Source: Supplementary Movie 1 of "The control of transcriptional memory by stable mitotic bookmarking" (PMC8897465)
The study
Early fly embryos are syncytial, and their nuclei divide rapidly and synchronously before cellularization. The authors combine live imaging and genomics to study GAF (GAGA factor), a DNA-binding protein, across these divisions and during the start of zygotic transcription.

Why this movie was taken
It is part of the basic description of GAF in living, otherwise unperturbed embryos. GAF carries a GFP tag at its own gene (GAF-GFP); the histone His2Av-mRFP marks chromatin. Left panel: GAF-GFP alone (green). Middle: His2Av-mRFP alone (red). Right: merge. Each frame is a maximum projection of 15 confocal planes 1 µm apart, representing whole nuclei, about 9.5 s per stack. The printed clock (read as h:min:s) runs from 00:00:00 to 00:40:39. Scale bar 5 µm. The text links such movies to the passage from nuclear cycle 13 to 14; exactly which cycles this file covers is not stated.

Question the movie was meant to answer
How is GAF distributed relative to chromatin and the rest of the embryo over the cell cycle, and does this change with time?

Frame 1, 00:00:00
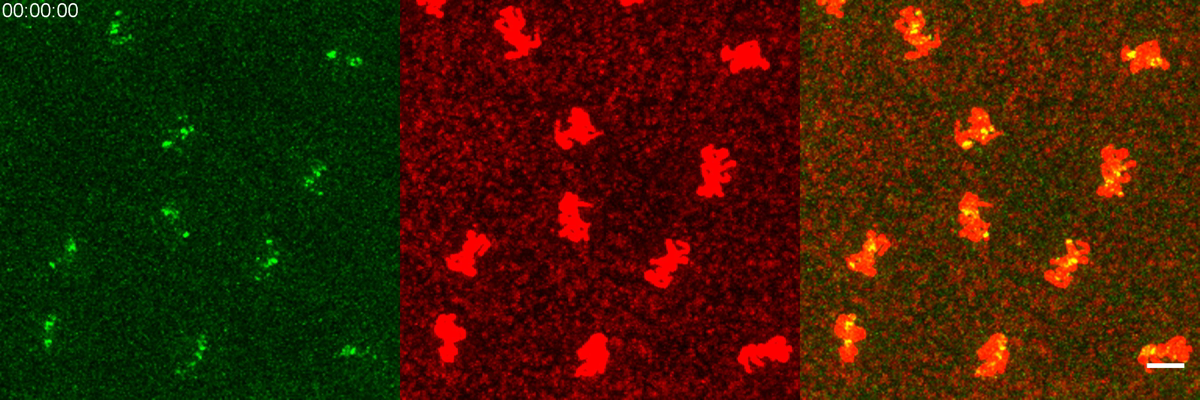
This is a syncytial fly embryo: its nuclei share one cytoplasm just beneath the surface and divide in near-synchrony, driven by maternally supplied Cdk1-cyclin oscillations. Between mitoses, each interphase gives only minutes to rebuild nuclei, replicate DNA and attempt transcription. GAF, a maternally loaded DNA-binding protein, recognises GAGAG-type motifs at many promoters and, from other work, also GA-rich satellite repeats in heterochromatin. The movie asks whether GAF leaves chromosomes as they condense, as many transcription factors do, or stays and carries binding through division.

The embryo is now in mitosis. His2Av marks compact, irregular chromosome masses with projecting arms and no rounded nuclear outline, fitting late prometaphase or metaphase; no separated sister sets are visible, so anaphase has not begun. GAF remains on these chromosomes, but only as several small foci per mass. The rest of the chromatin carries little detectable GAF, and a weak signal fills the cytoplasm, probably including GAF released from the chromosomes. The foci probably mark satellite-rich pericentromeric regions, though clustered promoter sites cannot be excluded without a locus marker. The nuclei are roughly 10–15 µm apart, sparse enough to suggest a division before that of cycle 13; counting later divisions will test this.

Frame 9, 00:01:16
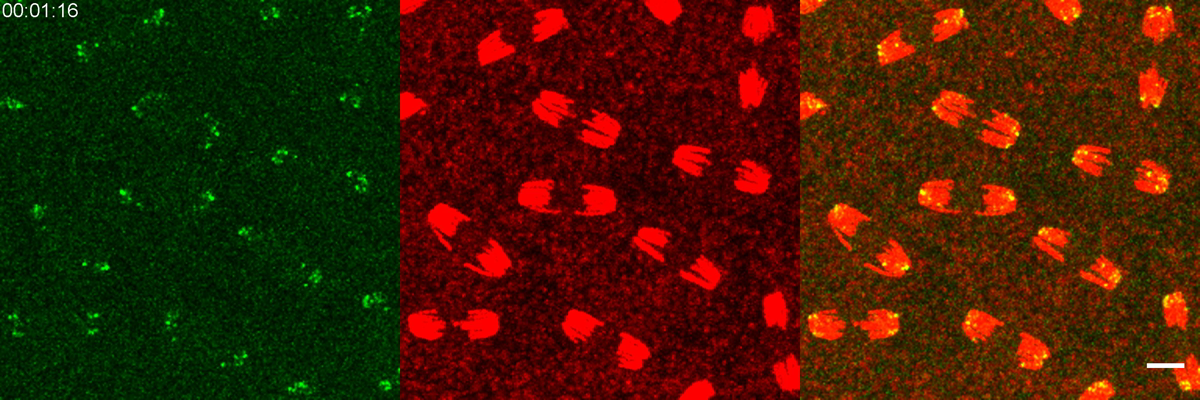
The nuclei have passed through anaphase almost together, and GAF has travelled with the chromosomes into both daughter sets. The chromosomes stayed aligned for roughly the first 30 s, then the sisters parted between about 38 and 51 s and now lie some 8 µm apart, each set having moved at roughly 0.1 µm/s. Such an abrupt, shared switch fits APC/C activation, which frees separase to cleave cohesin (not imaged here).

The GAF foci faded through late metaphase, losing more than half of their bright signal between 00:00 and 00:47, so GAF was still coming off the chromosomes. They were weakest just as the sisters parted and have since recovered to about their starting level, now shared between two sets. GAF loss therefore seems to turn into rebinding within seconds of anaphase onset, although individual molecules are not followed.

The chromosomes are pulled centromere-first: His2Av shows compact poleward fronts with arms trailing toward the midzone. The GAF foci sit mainly at those fronts and are sparse along the arms. This strengthens the pericentromeric, satellite-rich reading, which matches fixed and live work in which GAF stays on mitotic chromosomes as small foci at GA-rich repeats [PMC8079149].

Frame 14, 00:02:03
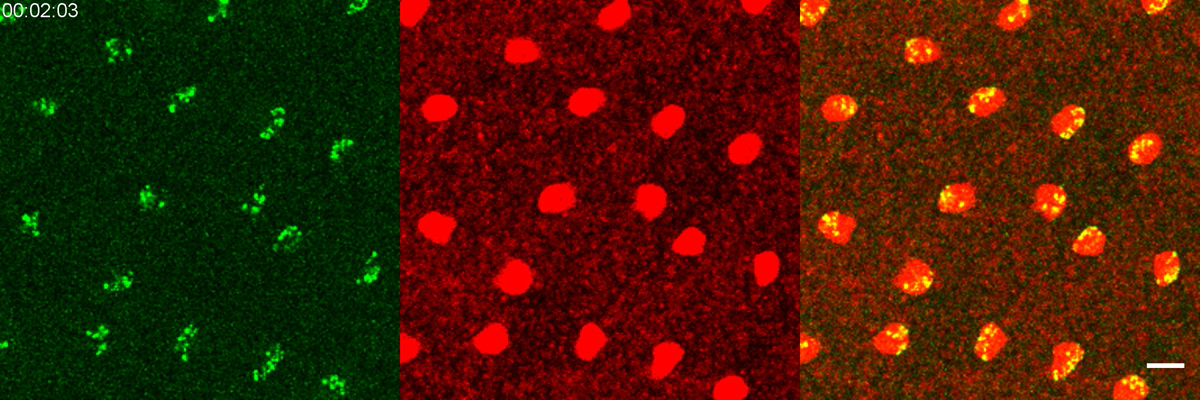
The embryo is moving from late anaphase into telophase, and GAF accumulates strongly on chromatin before the nuclei have re-expanded. Sister sets move from about 8 to 11–12 µm apart, probably through spindle elongation. Their trailing arms draw in, mostly by 01:44–01:54, leaving small, rounded His2Av masses that are still densely packed.

The recovery that began as the sisters parted now accelerates: the bright GAF signal about doubles between 01:16 and 01:35, while arms still trail, and levels off by about 01:54. Compaction can crowd existing foci together, but so large a gain at fronts that were already compact suggests that GAF is also being recruited from the cytoplasm. Falling Cdk1 activity could permit this by reversing mitotic phosphorylation, though neither is imaged, nor is the re-forming envelope.

The foci remain biased toward the former spindle pole. This is the Rabl arrangement, with centromeres to one side and arms behind, and it further supports pericentromeric repeats as their main location. GAF does not yet fill the nuclei, so widespread nuclear import or binding is not apparent.

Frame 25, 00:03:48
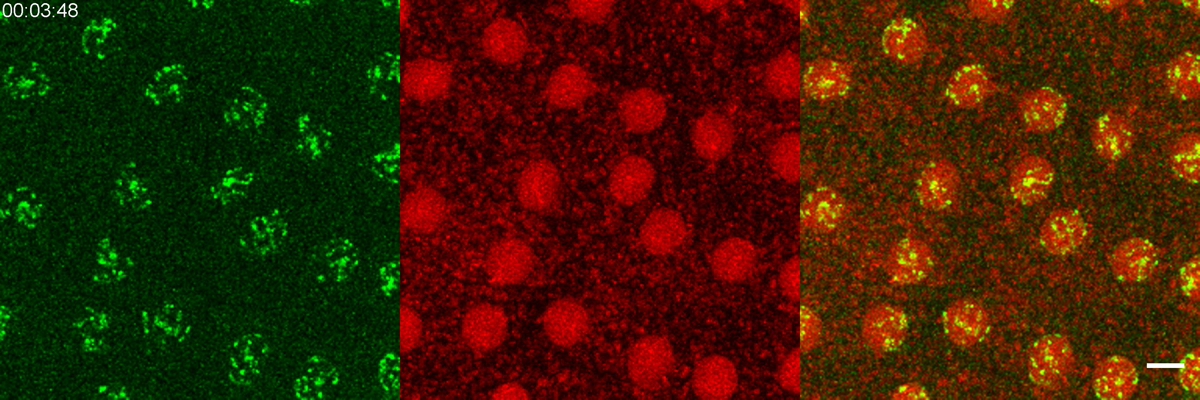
The nuclei are leaving mitosis and entering interphase: chromatin decondenses, and the GAF-bound regions unfold with it. His2Av masses stay dense until about 02:22, then quickly loosen and round up by 02:51–03:10, swelling more slowly afterwards from about 5 to 6 µm across. Their dimming mainly reflects the same histones spreading through a larger volume. The smooth outlines suggest that envelopes have closed and that import is driving the swelling, although neither is imaged.

The tight, polar GAF clusters open into many small foci and short strings, often near the nuclear rim. Individual foci first weaken as they spread, then stand out again by 03:48. Dispersal of existing clusters probably explains much of the increase in number, with new binding or import adding to it. Several nuclei still have foci concentrated on one side, so Rabl polarity partly persists. GAF between foci remains scarcely above cytoplasmic level.

The roughly 12 µm average spacing suggests early cycle 12, still provisional.

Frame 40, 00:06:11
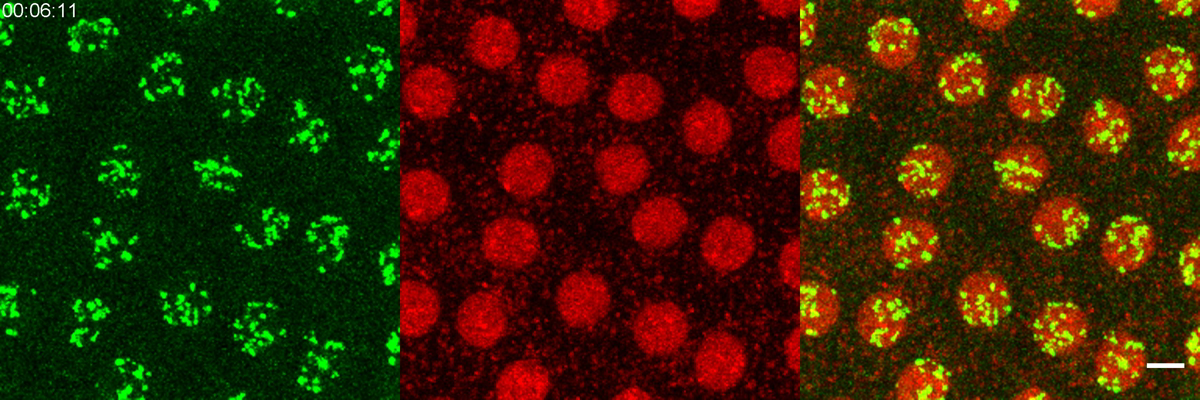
The nuclei are in interphase, and GAF is accumulating at its existing sites rather than spreading through the nucleoplasm. The foci stay fine until about 04:36, then brighten and thicken steadily from about 05:04. By 06:11 the small dots and short strings have become coarser, partly joined clumps, with little GAF between them. Continuing nuclear import probably supplies the protein. Neighbouring repeat blocks may also be coalescing, perhaps helped by GAF's self-associating BTB domain, and replication could add binding sites; none of these is imaged directly.

The clumping is not early chromosome condensation: His2Av remains smooth and the nuclei are still round, swelling from about 6 to 7 µm. His2Av also falls in the surrounding cytoplasm, consistent with import into nuclei. Many clumps still lie at the rim or to one side, so Rabl-like polarity outlasts decondensation. The persistent one-sidedness favours satellite-rich regions as the main sites; smaller amounts of GAF at promoters would be hard to see here.

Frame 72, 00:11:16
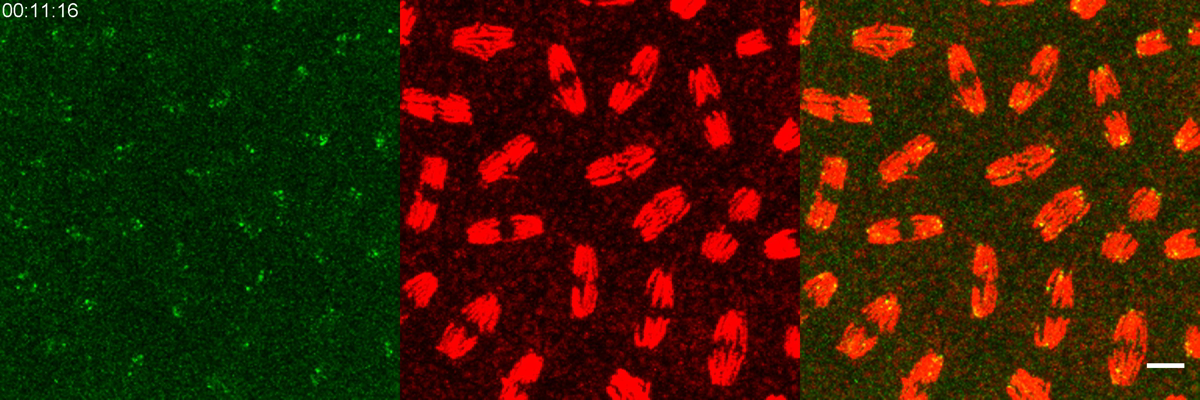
The nuclei have entered the next mitosis, and most GAF has left the chromosomes during condensation. By 06:59 the clumps have rounded into discrete foci. A faint GAF haze grows between them from about 06:40 while His2Av gradually coarsens, and both are plain by 07:56, marking prophase. The foci keep their brightness until about 08:15. Over the next 40 s the haze mixes out, cytoplasmic GAF rises and the foci fade, all almost together. The haze lingering around condensed chromosomes at 08:44 fits the semi-closed mitosis of fly embryos. Mitotic phosphorylation could drive this release, but dilution of nuclear GAF into the common cytoplasm could also empty the sites; neither is imaged.

The foci continue to fade on aligned chromosomes and reach a minimum at about 10:50–10:57, as the first sisters part. At 11:16 sister sets are separating, with small lags between spindles, and fine foci stand out again at poleward fronts. This argues against bleaching and suggests early rebinding, as in the first mitosis. The foci are much fainter at their minimum than in that mitosis, so retention is small here. The roughly 10-minute anaphase-to-anaphase interval fits cycle 11 or 12; spacing favours 12.

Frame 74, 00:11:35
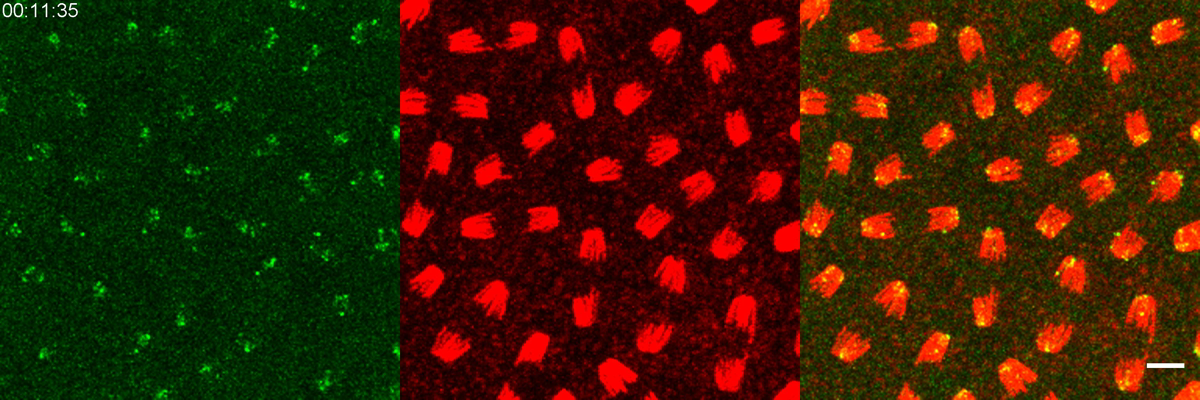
The chromosomes are completing anaphase, and GAF is returning to its sites while their arms are still extended. Even the slowest spindle, whose sisters were barely apart at 11:16, has largely separated by 11:35, so the lag between neighbouring nuclei is only about 10–20 s. Where sisters can be paired, they have moved from about 6 to 9 µm apart, close to the speed of the previous anaphase. A few long arms still trail into the midzone and probably clear as their last sister links resolve.

GAF foci brighten and multiply at both steps, including in sets that had already separated by 11:16, and they remain concentrated at the centromere-leading fronts. Chromosome untangling or compaction is therefore less likely to explain the gain, which favours rebinding from the cytoplasm beginning in anaphase. Falling Cdk1 activity or phosphatase action could trigger it, though neither is imaged. GAF along the arms is still sparse, so sites at pericentromeric repeats probably recover first, or are simply dense enough to be seen first.

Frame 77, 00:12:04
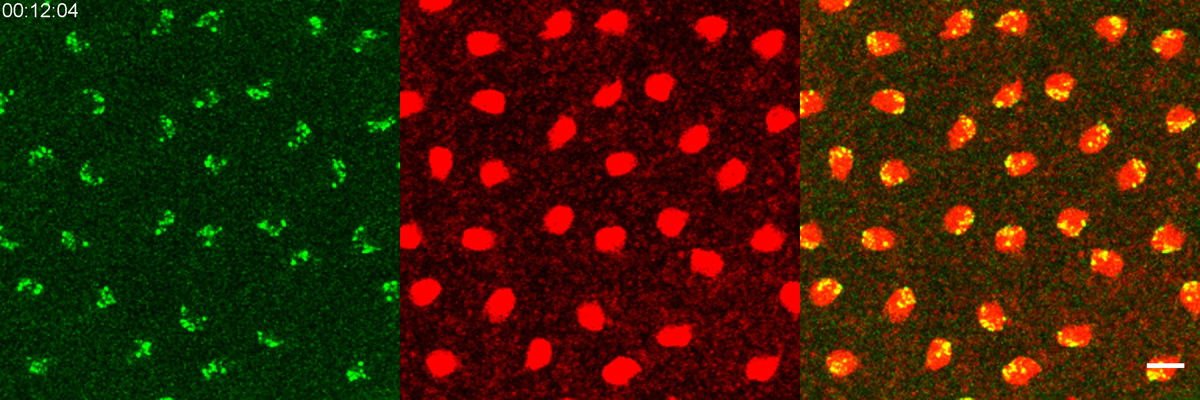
The chromosomes are moving into telophase, and GAF is loading strongly onto their centromere-side regions before the nuclei have begun to re-expand. Arms shorten at every step and the last long trailers, still evident at 11:45, are gone or nearly so by 12:04, leaving dense masses about 4 µm across. The late trailers were therefore slow to clear, not persistent bridges.

GAF foci brighten and multiply steadily, forming arcs over the former poleward face while the opposite half of most masses stays nearly bare. Because the gain is at fronts that were already compact, arm retraction alone cannot easily explain it. With no swelling and no GAF haze between foci, direct binding from the cytoplasm seems likelier than bulk nuclear import, although envelope re-formation is not imaged.

The first mitosis showed the same order on a similar schedule, roughly a minute after anaphase onset. This suggests that mitotic exit resets GAF binding each cycle, beginning at probable pericentromeric repeats; weaker promoter binding could go undetected.

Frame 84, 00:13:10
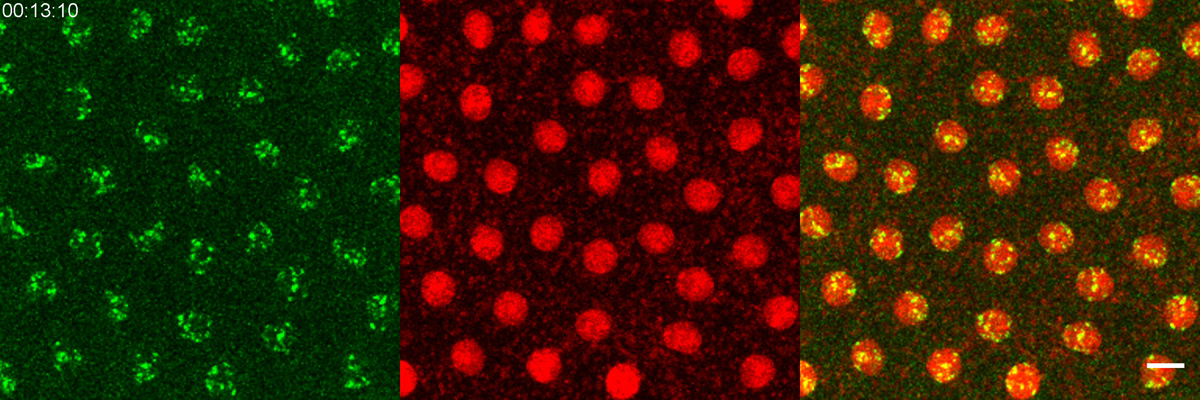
The nuclei are passing from telophase into interphase, and their GAF-bound chromatin is unfolding with the rest. His2Av masses stay dense while losing their angular shapes until about 12:23, then loosen from about 12:42. By 13:10 almost all are round and paler, with uneven texture, and have grown from about 3.8 to 4.4 µm. Swelling across the field within tens of seconds fits envelope closure and import, neither imaged.

GAF arcs open into finer foci spread over more of each nucleus, many along the rim, although several nuclei remain one-sided. Foci multiply while individual ones dim, so unfolding of sites already loaded probably contributes more than new binding. Between foci there is still no clear GAF haze: bulk nuclear filling has not followed rounding, as in the previous cycle.

Decondensation again begins a little over 1.5 minutes after anaphase onset. Nuclei now lie roughly 9–10 µm apart, versus 12 µm before, supporting early cycle 13.

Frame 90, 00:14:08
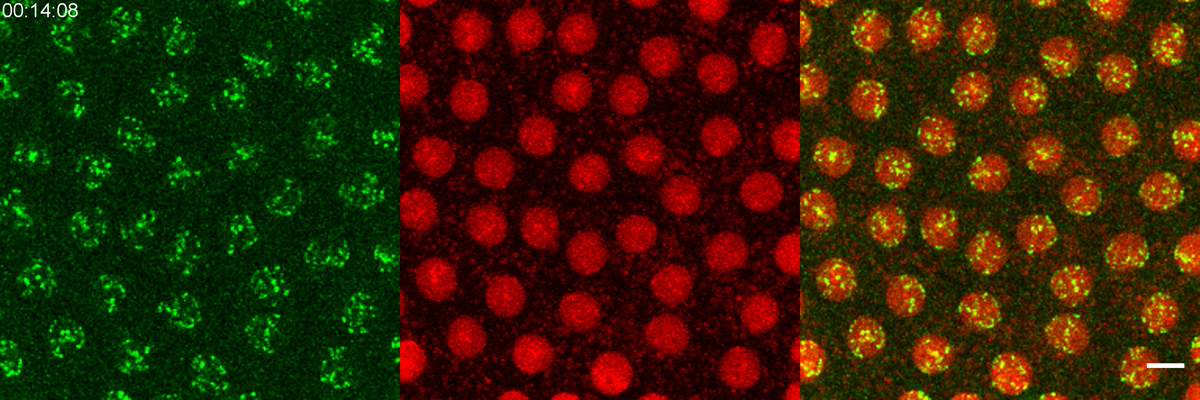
The nuclei are growing through early interphase, and GAF-bound chromatin keeps unfolding as each nucleus gains volume. They swell steadily from about 4.4 to 5.1 µm, a gain of roughly two-thirds in volume. His2Av becomes paler and more even, as expected if decondensing chromatin fills the added space, presumably driven by nuclear import.

GAF foci are resolved as more numerous separate dots and short strings, many at the rim. They are not diluted like the histone: by 13:58–14:08 many foci stand out slightly more sharply. Continued GAF binding probably offsets their dispersal, although wider spacing also makes them easier to resolve. The space between foci remains near cytoplasmic level, so incoming GAF is probably captured at sites rather than staying free.

Some nuclei remain one-sided while others look evenly dotted. That need not mean Rabl polarity is lost: a companion movie from the same study shows the large GAF puncta mainly on the apical side of interphase nuclei, a polarity this whole-nucleus projection hides. About three minutes after anaphase onset, the sequence matches the previous cycle.

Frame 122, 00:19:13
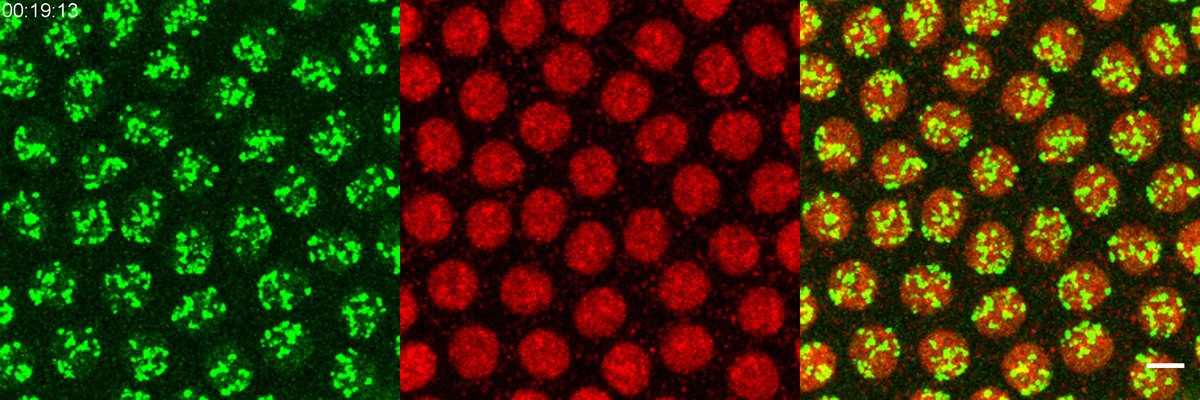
The nuclei are well into interphase and keep concentrating GAF at a limited set of chromatin sites. Fine dots brighten from about 14:55, thicken by 15:52–16:40, and form coarse, partly joined clumps by 17:28–19:13, while nuclei grow from about 5.1 to 6.5 µm. Continued import with capture at dense binding sites, and some coalescence of neighbouring repeat blocks, probably explains both brightening and thickening. Much of each nucleus still lacks clumps. A faint GAF haze in those spaces becomes easier to see, mainly because the cytoplasm dims around it; the haze itself hardly changes from about 15:40 to 19:13. Nuclear uptake is therefore still going mostly into the clumps, with a small diffuse or weakly bound pool beside them.

His2Av becomes slightly mottled by about 18:25. Nuclei remain round and GAF clumps have not broken down, so this may be chromatin reorganisation or the approach to prophase, but not clear condensation.

About eight minutes after anaphase onset, these nuclei have passed the age at which prophase was evident last cycle. This lengthening supports cycle 13; slower replication and Chk1 restraint of Cdk1 cause it in other work.

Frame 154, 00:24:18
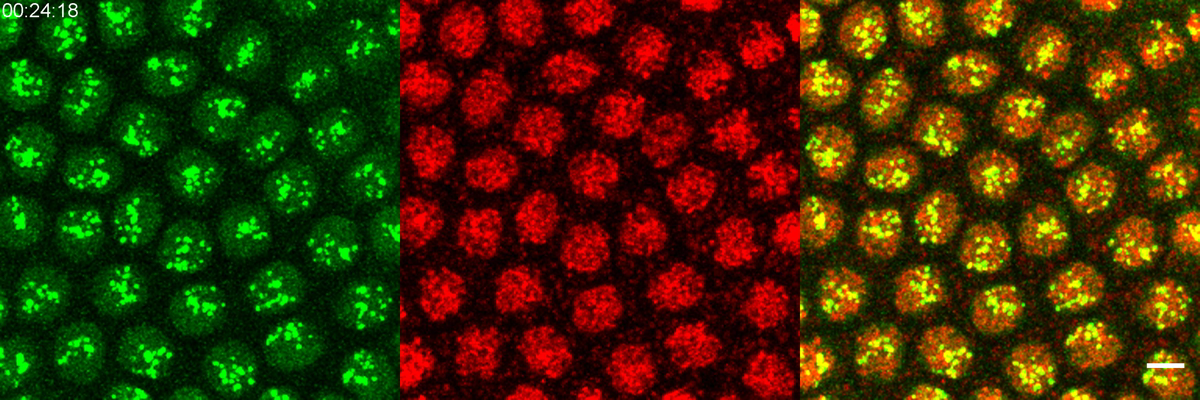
The nuclei are entering mitosis again: a diffuse GAF pool grows inside them while their clumps round up and their chromosomes begin to condense. The joined clumps separate into rounder foci by about 20:57. The pool between them strengthens from about 20:10 and levels off near 22:14. The cytoplasm keeps dimming until about then, so continued import supplies at least part of this pool; GAF released from clumps could supply the rest. His2Av coarsens gradually over the same minutes, and by 22:23 its brighter patches begin to coincide with GAF foci, as they did not at 19:13. Pool growth and early condensation therefore overlap, and neither clearly comes first.

His2Av is clearly granular at 23:30, and by 24:18 the chromatin is coarse and ragged. The GAF pool still fills a rounded space extending beyond it, which suggests that the nuclear boundary still limits mixing. The foci are somewhat smaller than at 19:13 but persist in every nucleus, so most dense-site GAF has not yet left.

Clear prophase arrives about 12–13 minutes after anaphase onset, versus 7 last cycle, strengthening the cycle 13 assignment. The mottling at 18:25 belongs to a slow coarsening rather than to prophase itself.

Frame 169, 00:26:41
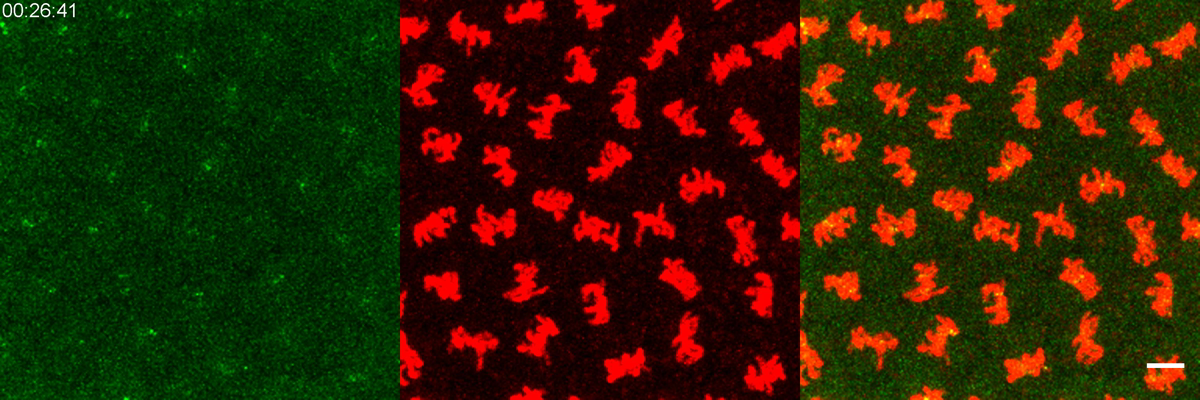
The embryo has moved from prophase to late prometaphase or metaphase, and GAF leaves the chromosomes as the nuclear contents mix with the cytoplasm. The GAF haze around the chromosomes disperses first on one side of the field, by about 24:27, and reaches the far edge nearly a minute later, probably because the nuclear boundary becomes permeable in a wave; the envelope is not imaged. In most nuclei the foci fall to half their signal within about 10 s of the haze. The two pools therefore drop together rather than in separate steps. Mitotic modification of GAF could release it, but dilution of the free pool into the shared cytoplasm, where GAF signal roughly doubles, could also drain the sites.

The densest foci leave a longer tail, becoming few and small by 25:24 and bare traces by 26:21–26:41, so some GAF there dissociates slowly or is recaptured. The tail fades while His2Av condenses from ragged, looped chromatin into compact masses with stubby projecting arms. Compaction should concentrate any bound GAF, so this is real release, and the brighter cytoplasm argues against bleaching. Traces still overlie some chromosome masses, so retention is small but not zero.

No sister sets have separated by 26:41.

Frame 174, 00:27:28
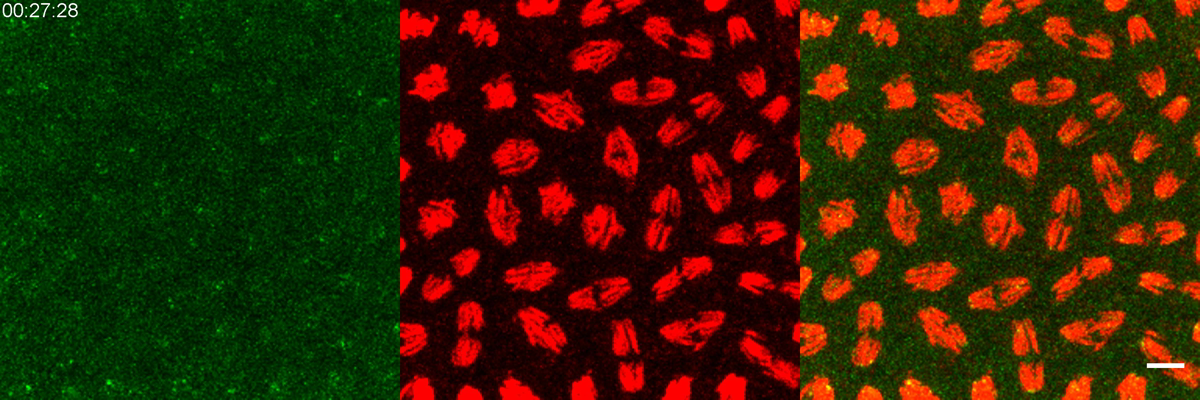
The embryo is entering anaphase as a wave rather than all at once. Sisters begin parting at one edge of the field at about 26:50–27:00. The front then crosses some 50 µm in about 40 s, a little over 1 µm/s, while nuclei at the far corner remain unseparated at 27:28. In other work, Cdk1 activity waves through the shared cytoplasm time such fronts, and mechanical signalling between nuclei has also been proposed [PMC3813724]; neither is measured here. The edge that leads is among the first to have lost its prophase GAF haze, so the order was set before metaphase, when all the chromosomes looked alike.

In each spindle, His2Av opens from a compact mass into a lens of stretched strands, then two sets up to about 6 µm apart, as centromeres lead and arms disengage later.

GAF passes through its minimum at about 27:10, while the front is crossing. Some separated sets carry faint, fine foci toward their poles, but there is no clear recovery yet, so anaphase onset alone does not immediately restore strong binding. The roughly 16-minute anaphase-to-anaphase interval firmly supports cycle 13, making the next interphase cycle 14.

